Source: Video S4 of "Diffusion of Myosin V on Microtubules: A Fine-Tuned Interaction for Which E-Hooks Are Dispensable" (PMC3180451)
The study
The authors use total internal reflection fluorescence microscopy (TIRFM) on purified proteins to ask how myosin V, a motor that walks on actin, interacts with microtubules. They compare wild-type myosin V with mutants in which the charge of a surface loop of the motor head (loop 2) is changed, and intact microtubules with microtubules whose negatively charged C-terminal tubulin tails (E-hooks) have been cut off by the protease subtilisin.

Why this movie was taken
It shows the wild-type motor (a truncated, dimeric chicken myosin Va) on subtilisin-treated microtubules made from porcine brain tubulin. There are no cells. Bright particles are myosin V labelled with a Cy3 antibody; dim filaments are Atto488-labelled microtubules fixed to the flow-cell surface. The buffer contains 25 mM KCl. Excitation is at 532 nm and the images are false-coloured. Single panel, 328 frames recorded at 5 frames per second (about 65 s), displayed at three-fold speed. Scale bar 2 µm.

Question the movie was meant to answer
How, if at all, does wild-type myosin V interact with a microtubule that lacks E-hooks, and what does a particle do over time?

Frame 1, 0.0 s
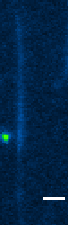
Myosin V is a two-headed motor that normally walks along actin, using ATP to take 36-nm steps hand over hand. A microtubule is not its track. In earlier single-molecule work, however, myosin V was seen to diffuse back and forth along microtubules without directed stepping. The likely basis is electrostatic: positively charged residues in loop 2 of each head are drawn to the glutamate-rich, negatively charged E-hooks that fringe the tubulin lattice, holding the motor loosely enough to slide. Here subtilisin has cut those tails away, although the acidic tubulin body remains. The low salt (25 mM KCl) screens charge only weakly, so any residual attraction has a good chance of showing. If E-hooks are essential, motors should fail to bind or leave quickly; if they only help, motors may still dock, and either stay put or diffuse.

At the start the microtubule carries no evident motor: its Atto488-labelled lattice runs for roughly 12 µm with no Cy3 spot on it, including in the close-up. The one bright myosin V particle sits more than 1 µm to the side, far beyond the reach of a single molecule, so it is probably stuck to the glass. One empty frame cannot yet show that binding is lost.

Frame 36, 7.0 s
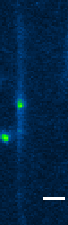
A myosin V has now docked on the tail-less microtubule and stays attached, so E-hooks are not strictly required for binding at this low salt. Docking follows an encounter that fails: a Cy3 particle approaches to within about 0.4 µm of the lattice by 1.0 s, then moves off to the side and out of view. At 2.2 s a particle, perhaps the same one, comes in from that side, and by 2.6 s it sits on the lattice.

Once bound, the motor moves in quick shifts separated by holds. It stays within about 0.05 µm from 3.2 to 5.0 s, shifts roughly 0.5 µm along the axis between two frames at 5.6 s, drops back about 0.35 µm at 6.6 s and holds again. The off-lattice particle barely moves, which rules out stage drift and supports its being stuck to the glass. The reversal argues against directed stepping and suggests one-dimensional diffusion interrupted by stickier contacts, though a few moves cannot prove it. Probably loop 2 is held weakly by acidic residues remaining on the tubulin body; incomplete subtilisin cleavage is an alternative.

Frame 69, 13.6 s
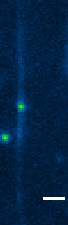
The myosin V keeps its grip on the tail-less lattice for the whole interval, but its mobility changes: it darts back and forth, then stalls. Between 7.6 and 10.2 s it reverses several times, with shifts of about 0.4-0.8 µm, some of them 0.4-0.6 µm within 0.2 s. Over the time since docking, such moves give a diffusion coefficient near 0.09 µm²/s from one frame to the next. These repeated reversals strengthen the case for diffusion over directed stepping.

From 10.2 s the motor stays within about 0.1 µm, nearly as still as the particle stuck to the glass, where free sliding would carry it a few tenths of a micrometre each second. It has stopped within about 0.02 µm of where it held from 3.2 to 5.0 s, which hints at a stickier site on the lattice. Probably a head has met an acidic cluster on the tubulin body or a surviving E-hook. Its spot now lies about 0.07 µm to one side of where it lay during the earlier hold, so contact with the glass beside the microtubule is also possible; renewed sliding would argue against permanent sticking.

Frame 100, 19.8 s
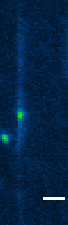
The myosin V frees itself from its pause and slides again without leaving the tail-less microtubule, so the stall was reversible. It holds until 16.0 s, which makes the pause nearly 6 s long, slips about 0.2 µm and briefly returns to the same place at 16.8 s before leaving it. It then moves about 0.35 µm along the axis by 17.8 s and roughly 0.2 µm in each of the next two seconds, about 0.7 µm in all, while the glass-bound particle stays put. Its spot also comes back to the microtubule's midline by about 18 s. This argues against permanent sticking to the glass, though a temporary contact there could explain the stall.

The drift is a creep of small shifts in one direction, averaging about 0.2 µm per second, not far below myosin V's usual walking speed on actin. A short one-way stretch is common in a random walk, and the earlier reversals still favour diffusion. Probably the motor alternates between a tighter contact and a loose electrostatic hold, with several weak contacts forming and breaking so that it slides before it can escape. Whether the stall came from a surviving E-hook, an acidic patch on the tubulin body or the glass remains open.

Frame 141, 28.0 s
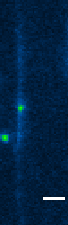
The same myosin V keeps sliding on the tail-less microtubule and turns round once more, so its movement still has no fixed direction. It drifts about 0.35 µm along the axis by 22.6 s, then reverses and travels roughly 0.9 µm the other way by 28.0 s, while the glass-bound particle stays put. The return averages under 0.2 µm per second, slowing from about 0.3 µm per sampled interval to half that. Four like moves in a row could still be chance, and a motor stepping along a polar track would not be expected to turn back.

The motor has now stayed attached for about 24 s without its E-hook partners. Treated as a random walk, these shifts give a diffusion coefficient near 0.02 µm²/s, a rough estimate from six moves. Probably the remaining acidic lattice holds loop 2 strongly enough to prevent escape, yet loosely enough for thermal motion to move it between contacts. Surviving E-hooks cannot be excluded.

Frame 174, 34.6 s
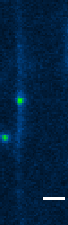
The myosin V stalls again on the tail-less microtubule, then breaks loose and slides in one fast run. From 28.0 to 31.4 s it stays within about 0.15 µm along the axis, a second pause of about 3.4 s. It then loosens, wandering over roughly 0.45 µm until 33.6 s, when it is back near its starting place. From there it covers about 0.75 µm by 34.4 s, with intermediate positions in every frame, while the glass-bound particle stays put.

With a single diffusion coefficient near 0.02 µm²/s, a typical shift over that run is under 0.2 µm, so neither the long stall nor this run fits well. My earlier value is better read as describing one moderately sticky period. Probably the motor switches between tight contact with the tubulin body and a looser hold that lets it slide quickly. Directed stepping is a poor explanation, since 0.75 µm in 0.8 s exceeds its usual pace on actin.

The motor dims for a few frames near 32.2 s but remains visible on the lattice throughout. It has therefore probably been the same molecule since docking, bound for about 32 s, and the run needs no release and rebinding.

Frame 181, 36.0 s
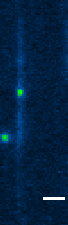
The myosin V is now in a mobile phase on the tail-less microtubule, sliding in quick, irregular shifts without coming off. It holds within about 0.1 µm until 35.0 s, moves nearly 0.5 µm along the axis by 35.2 s, and slips back by perhaps 0.1 µm at 35.6 s. It then advances about 0.3 and 0.2 µm in successive frames, with a lengthened spot at 35.8 s that suggests movement during the exposure. The glass-bound particle stays put.

The largest shift would take about thirteen 36-nm steps in 0.2 s, several times faster than ATP turnover allows on actin, so thermal sliding fits better than walking. These few shifts give a diffusion coefficient near 0.1 µm²/s, several times the value for the slow creep between 19.8 and 28.0 s and close to that of the quick shifts soon after docking. Probably the loop 2 contacts are all weak here.

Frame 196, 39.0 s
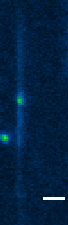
The myosin V stays on the tail-less microtubule and again alternates between holding and sliding, with another clear reversal. It shifts about 0.3 µm along the axis by 36.4 s, then stays within roughly 0.1 µm until 38.0 s, apart from a one-frame slip of about 0.2 µm. It then turns back, moving about 0.3 µm by 38.4 s and a further 0.85 µm by 39.0 s, while the glass-bound particle stays put. The lengthened spot at 39.0 s suggests the motor is still moving during the exposure.

The last shift averages about 1.4 µm per second, well above myosin V's usual pace on actin, so thermal sliding remains the better explanation. The 1.6 s hold is shorter than the two earlier stalls, of about 6 and 3.4 s, yet long for this phase: at the mobile-phase diffusion coefficient, a typical shift over that time would be over 0.5 µm. Probably contacts with the acidic tubulin body vary in lifetime, or surviving E-hooks sometimes catch a head. If this is one molecule, it has stayed bound for about 36 s.

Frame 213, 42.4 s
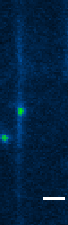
The myosin V is in another mobile phase on the tail-less microtubule and reverses again. By 39.6 s it has slid roughly 0.6 µm away from the level of the glass-bound particle. It then turns back and covers about 1.6 µm by 42.4 s, in uneven shifts: about 0.3 µm in each of the first two intervals, roughly 0.75 µm between 40.8 and 41.2 s, then 0.2 µm and less than 0.1 µm. The glass-bound particle stays put.

The return averages near 0.6 µm per second, which alone could pass for walking. Its fastest part, almost 2 µm per second, could not, and the reversal also fits thermal sliding better. These six shifts give a diffusion coefficient near 0.15 µm²/s, close to the earlier mobile phase. Probably loop 2 again makes only weak, short-lived contacts with the tubulin body. The slowing at the end is too brief to call a stall. If this is one molecule, it has stayed bound for nearly 39 s.

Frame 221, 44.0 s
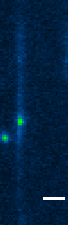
The myosin V stays in its mobile phase on the tail-less microtubule, so the slowing before 42.4 s was not the start of a stall. It slides on toward the level of the glass-bound particle, by about 0.4 µm in the first 0.2 s and a further 0.5 µm by 43.2 s. It then slips back roughly 0.35 µm by 43.4 s, regains that by 43.8 s and pauses, while the glass-bound particle stays put.

Since 39.6 s the motor has travelled about 2.5 µm net one way, near walking speed and over twice the typical random-walk distance. A weak bias cannot be excluded, but this run was picked out from a turning point, and the fast backward slip is hard to reconcile with stepping. These shifts again give a diffusion coefficient of 0.1-0.2 µm²/s. Probably loop 2's contacts with the tubulin body remain brief. If this is one molecule, it has stayed bound for about 41 s.

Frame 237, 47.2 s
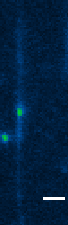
The myosin V turns round again on the tail-less microtubule, ending the long one-way run and weakening the case for the directional bias I left open. It holds until 44.6 s, slides about 0.55 µm toward the level of the glass-bound particle by 45.0 s, and is back at its former place by 45.6 s. It then moves away by a further 0.5 µm, darts out and back by about 0.35 µm between 46.2 and 46.6 s, and shifts another 0.4 µm away by 47.2 s. The glass-bound particle stays put.

These shifts again give roughly 0.15 µm²/s, so the mobile phase continues. The first slide averages about 1.4 µm per second, too fast for usual walking, and the out-and-back dart shows the motor reversing from one frame to the next. The hold is too brief to call a stall, and the return to the same place could be chance or a slightly stickier patch. Probably loop 2's weak contacts with the tubulin body let thermal motion carry the motor either way. If this is one molecule, it has stayed bound for nearly 45 s.

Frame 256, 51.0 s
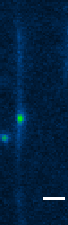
The myosin V keeps diffusing on the tail-less microtubule and turns round again, showing no sign of release. It barely moves until 48.0 s, lurches about 0.4 µm away from the level of the glass-bound particle at 48.2 s, and turns back at once. It slides the other way by about 1.7 µm by 50.4 s, with small reversals on the way, then reverses by about 0.6 µm within 0.2 s at 50.8 s. The glass-bound particle stays put.

These shifts give about 0.17 µm²/s from frame to frame and about 0.2 µm²/s over 0.4-1.6 s. A similar value at short and longer intervals is what free diffusion predicts; steady walking would make it rise with interval, and confinement would make it fall. The sample is small, but it supports thermal sliding. Probably loop 2 keeps remaking weak contacts with the acidic tubulin body, or with any surviving E-hooks, faster than the motor can escape. If this is one molecule, it has stayed bound for over 48 s.

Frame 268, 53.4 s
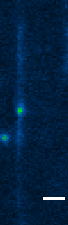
The myosin V goes on diffusing along the tail-less microtubule, turning back several times and showing no stall. It slides about 0.6 µm toward the level of the glass-bound particle by 51.8 s, moves out by nearly 0.4 µm and back by 0.3 µm by 52.4 s, then shifts about 0.75 µm away within a single 0.2 s frame. After slipping back about 0.3 µm it moves away again, by roughly 0.8 µm by 53.4 s. The glass-bound particle stays put.

The 0.75 µm shift averages nearly 4 µm per second, several times myosin V's pace on actin. At 53.0 s the motor's spot is longer and dimmer, then compact and bright again, so the dimming is better explained by movement during the exposure than by bleaching or release. These shifts give 0.2-0.25 µm²/s, not clearly different from earlier mobile phases.

If this is one particle, it has stayed bound for about 51 s. Probably its weak loop 2 contacts seldom all let go together. A bivalent antibody could also link two motors, adding contacts and prolonging attachment; the movie cannot test this.

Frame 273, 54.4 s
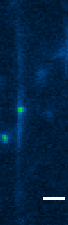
The myosin V stops sliding and holds one place on the tail-less microtubule for the whole second, staying within about 0.1 µm in six successive frames, though it jitters more than the glass-bound particle. At its recent 0.15-0.2 µm²/s, it should typically shift about 0.25 µm per frame and over 0.5 µm in a second, so five negligible shifts in a row are unlikely to be free diffusion. Probably a head has made a tighter contact with the tubulin body or a surviving E-hook. The hold is still much shorter than the early stalls, and whether it lasts is open. If this is one particle, it has stayed bound for about 52 s.

Meanwhile, faint, hazy signals appear off the lattice, one beside what is probably a second microtubule at the field's edge. They are probably labelled motors or free antibody passing near the glass, though drifting microtubule fragments are possible. None is seen to bind the main microtubule.

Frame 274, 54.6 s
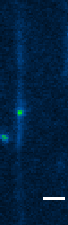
The myosin V shifts about 0.25 µm along the tail-less microtubule, toward the level of the glass-bound particle, so its hold probably lasted only about a second. The glass-bound particle moves no more than about 0.05 µm, so stage drift does not explain the shift. It matches the typical one-frame displacement at the recent 0.15-0.2 µm²/s, though one move cannot show that free sliding has resumed. Probably the tighter contact with the tubulin body, or with a surviving E-hook, has let go while weaker loop 2 contacts still keep the motor on the lattice.

The hazy signals off the lattice have gone within 0.2 s, including the one beside the probable second microtubule, so no lasting binding is seen there. Such a quick loss fits labelled motors, antibody or small aggregates briefly near the glass better than drifting microtubule fragments, which should linger longer. If this is one particle, it has stayed bound for about 51 s.

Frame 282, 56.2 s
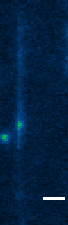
The myosin V resumes sliding on the tail-less microtubule, hesitantly and then fast, so the one-second hold was not a lasting arrest. By 54.8 s it slips about 0.2 µm back, almost to where it had been held, then returns by 55.2 s and stays within roughly 0.1 µm until 55.6 s. It then moves toward the level of the glass-bound particle by about 0.55 µm by 56.0 s and 0.45 µm by 56.2 s, while that particle stays put.

The last two shifts average about 1.4 and over 2 µm per second, too fast for normal walking. All six give about 0.2 µm²/s, as before the hold, but nearly all of this comes from the final 0.6 s. Such unevenness can arise by chance in a random walk, yet it also suits loop 2 contacts with the tubulin body, or surviving E-hooks, that vary in strength.

The longer, dimmer spot at 56.2 s probably reflects movement during the exposure. If this is one particle, it has stayed bound for about 53 s.

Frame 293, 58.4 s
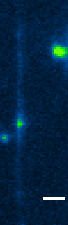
The myosin V keeps diffusing on the tail-less microtubule, reversing several times and ending almost where it began. It slides about 0.6 µm toward the level of the glass-bound particle by 56.6 s, slips back roughly 0.15 µm, holds briefly, and moves away by 0.45 µm by 57.6 s. It then shifts about 0.3 µm toward that level and 0.4 µm away again, while the glass-bound particle stays put. About 2 µm of movement thus yields under 0.2 µm net, which argues against directed stepping; the shifts again give roughly 0.2 µm²/s. Probably loop 2's weak contacts still let thermal motion act either way. If this is one particle, it has stayed bound for about 55 s.

At 58.4 s a much larger, brighter body appears beside the probable second microtubule. It is probably an aggregate of labelled motors or antibody arriving from solution, too bright to be one motor. Its centre lies roughly 0.6 µm off that filament, so one frame cannot show binding.

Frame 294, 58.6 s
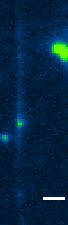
The aggregate beside the probable second microtubule probably sinks closer to the glass or turns over. Within 0.2 s its saturated area roughly doubles and stretches obliquely to the edge of the field, overlapping the filament's position, while its far side hardly moves. TIRF excitation falls off steeply with height, so a descending clump would brighten and look larger without gaining any motors; a second clump joining it is also possible. The uneven outline supports a multi-particle body rather than one myosin V. Overlap is not binding, because the saturated signal hides the filament and part of the body may lie outside the field. Whether it lingers there will be more telling.

The myosin V on the main tail-less microtubule stays within about 0.1 µm, as does the glass-bound particle. One small shift is common in free diffusion, so this is not yet a stall. The motor shows no response to the aggregate, several micrometres away. If this is one particle, it has stayed bound for about 55 s.

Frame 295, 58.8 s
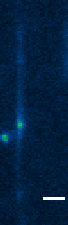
The aggregate has gone from beside the probable second microtubule within 0.2 s, so it passed through without lasting attachment there. It was seen in only two frames, and the faint filament at the field's edge now shows no bright spot left behind. Bleaching of so many dyes at once is unlikely. More probably the clump rose out of the shallow TIRF layer or was carried past the edge. Its stretching toward that edge at 58.6 s may therefore have been movement during the exposure, rather than the sinking or turning I favoured.

The myosin V stays on the main tail-less microtubule, shifting by only 0.1 µm or slightly more toward the level of the glass-bound particle, which stays put. This is close to measurement error and too brief to call a stall. The contrast with the passing clump supports a real hold on the lattice, probably through loop 2's weak contacts. If this is one particle, it has stayed bound for about 55 s.

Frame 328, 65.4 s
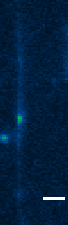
The myosin V is still diffusing on the tail-less microtubule when the recording ends, after several more reversals. It works its way toward the level of the glass-bound particle, keeping within about 0.1 µm from 60.6 to 61.8 s, then shifts about 0.65 µm in a single frame and nearly draws level with it at 62.0 s. It moves away by roughly 1.1 µm by 62.8 s, returns almost to that level at 63.6 s, and finally slides back about 1.6 µm by 65.4 s, while the glass-bound particle stays put. The small shifts near 58.8 s were therefore not the start of a lasting stall.

These moves give about 0.16 µm²/s from frame to frame and 0.11 µm²/s over a second. Over the whole time since 33.6 s the value is 0.16-0.18 µm²/s at every interval from 0.2 to 1.6 s, which favours free diffusion over walking or confinement.

The motor is visible on the lattice in every frame, so it is probably one particle bound for about 63 s, a minimum because no release is seen. E-hooks are thus probably dispensable for holding and sliding at 25 mM KCl, with loop 2 probably drawn to the acidic tubulin body. Surviving E-hooks remain possible, and whether E-hooks normally strengthen the hold needs many motors on intact and digested microtubules.

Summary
Myosin V walks along actin using ATP, but on this microtubule it behaves as a loosely held, thermally driven slider. The positively charged loop 2 in its heads is probably drawn to acidic residues on the tubulin body that remain after subtilisin removes the E-hooks.

The lattice is empty at 0.0 s. A Cy3 particle comes close at about 1.0 s and leaves; a motor docks between 2.2 and 2.6 s and darts back and forth between holds. It stalls from 10.2 to 16.0 s, creeps one way and then the other, and stalls again from 28.0 to 31.4 s. From about 34 s it is mostly mobile, with repeated reversals and brief holds, including one of about a second near 54 s. Its diffusion coefficient is about 0.09 µm²/s from frame to frame before the first stall, about 0.03 µm²/s between the stalls, and about 0.16 µm²/s after 33.6 s. It is still bound at 65.4 s, about 63 s after docking, and is visible in every frame. A glass-stuck particle stays put, ruling out stage drift, and a passing aggregate (58.4-58.6 s) leaves nothing behind.

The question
Wild-type myosin V can bind a subtilisin-treated microtubule and diffuse along it in both directions, with pauses, for about a minute. The movie shows this behaviour clearly for one particle: docking by 2.6 s, stalls at 10.2-16.0 and 28.0-31.4 s, reversals such as 38.2-39.6 and 44.6-47.2 s, and continued attachment at 65.4 s. The reversals, the shifts faster than walking, and a diffusion coefficient that stays the same from 0.2 to 1.6 s in the mobile phase argue against directed stepping.

It answers the wider question only partly. One particle gives no typical dwell time, and incomplete E-hook removal cannot be excluded. In the study's companion movie of the same motor on intact microtubules at 25 mM KCl, one particle likewise lands, diffuses at about 0.06 µm²/s and stays to the end, about 46 s, so the behaviour looks alike in kind; single particles cannot show a difference in strength. The role of loop 2 is inferred: the loop 2 mutant Minus13, in its own movie, also diffuses, so this movie does not show that loop 2 makes the contact.

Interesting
1. Mobility rises after about 34 s, and long stalls stop. One diffusion coefficient cannot explain the track: simulated free diffusion at its average, 0.1 µm²/s, gave no hold longer than about 2 s, against 6 s here. In the first stall the spot lies about 0.07 µm off its usual line, so the motor may have gripped the microtubule's flank or the glass. The particle in the Minus13 movie, on microtubules not described as digested, also stalls for nearly 20 s. Confidence is high that mobility varies, low on the cause. Test: fit two-state diffusion to many tracks, map stall sites, and vary nucleotide.

2. Landing seems rare but attachment long: one motor is clearly seen to dock on roughly 12 µm of lattice in 65 s, after one close approach that failed, and it never leaves. The intact-microtubule movie shows the same pattern, so the idea that E-hooks chiefly help capture motors gains no support here. Confidence is low, as motor concentration is unknown and the movies may have been chosen for long events. Test: measure landing rates and dwell times at matched concentration on intact and digested microtubules, confirming tail removal by blot.

3. The minute-long hold may need several contacts, from two heads or from motors linked by a bivalent antibody. Confidence is low. Test: compare single-headed with dimeric motors carrying a monovalent label, count bleaching steps, and titrate salt.

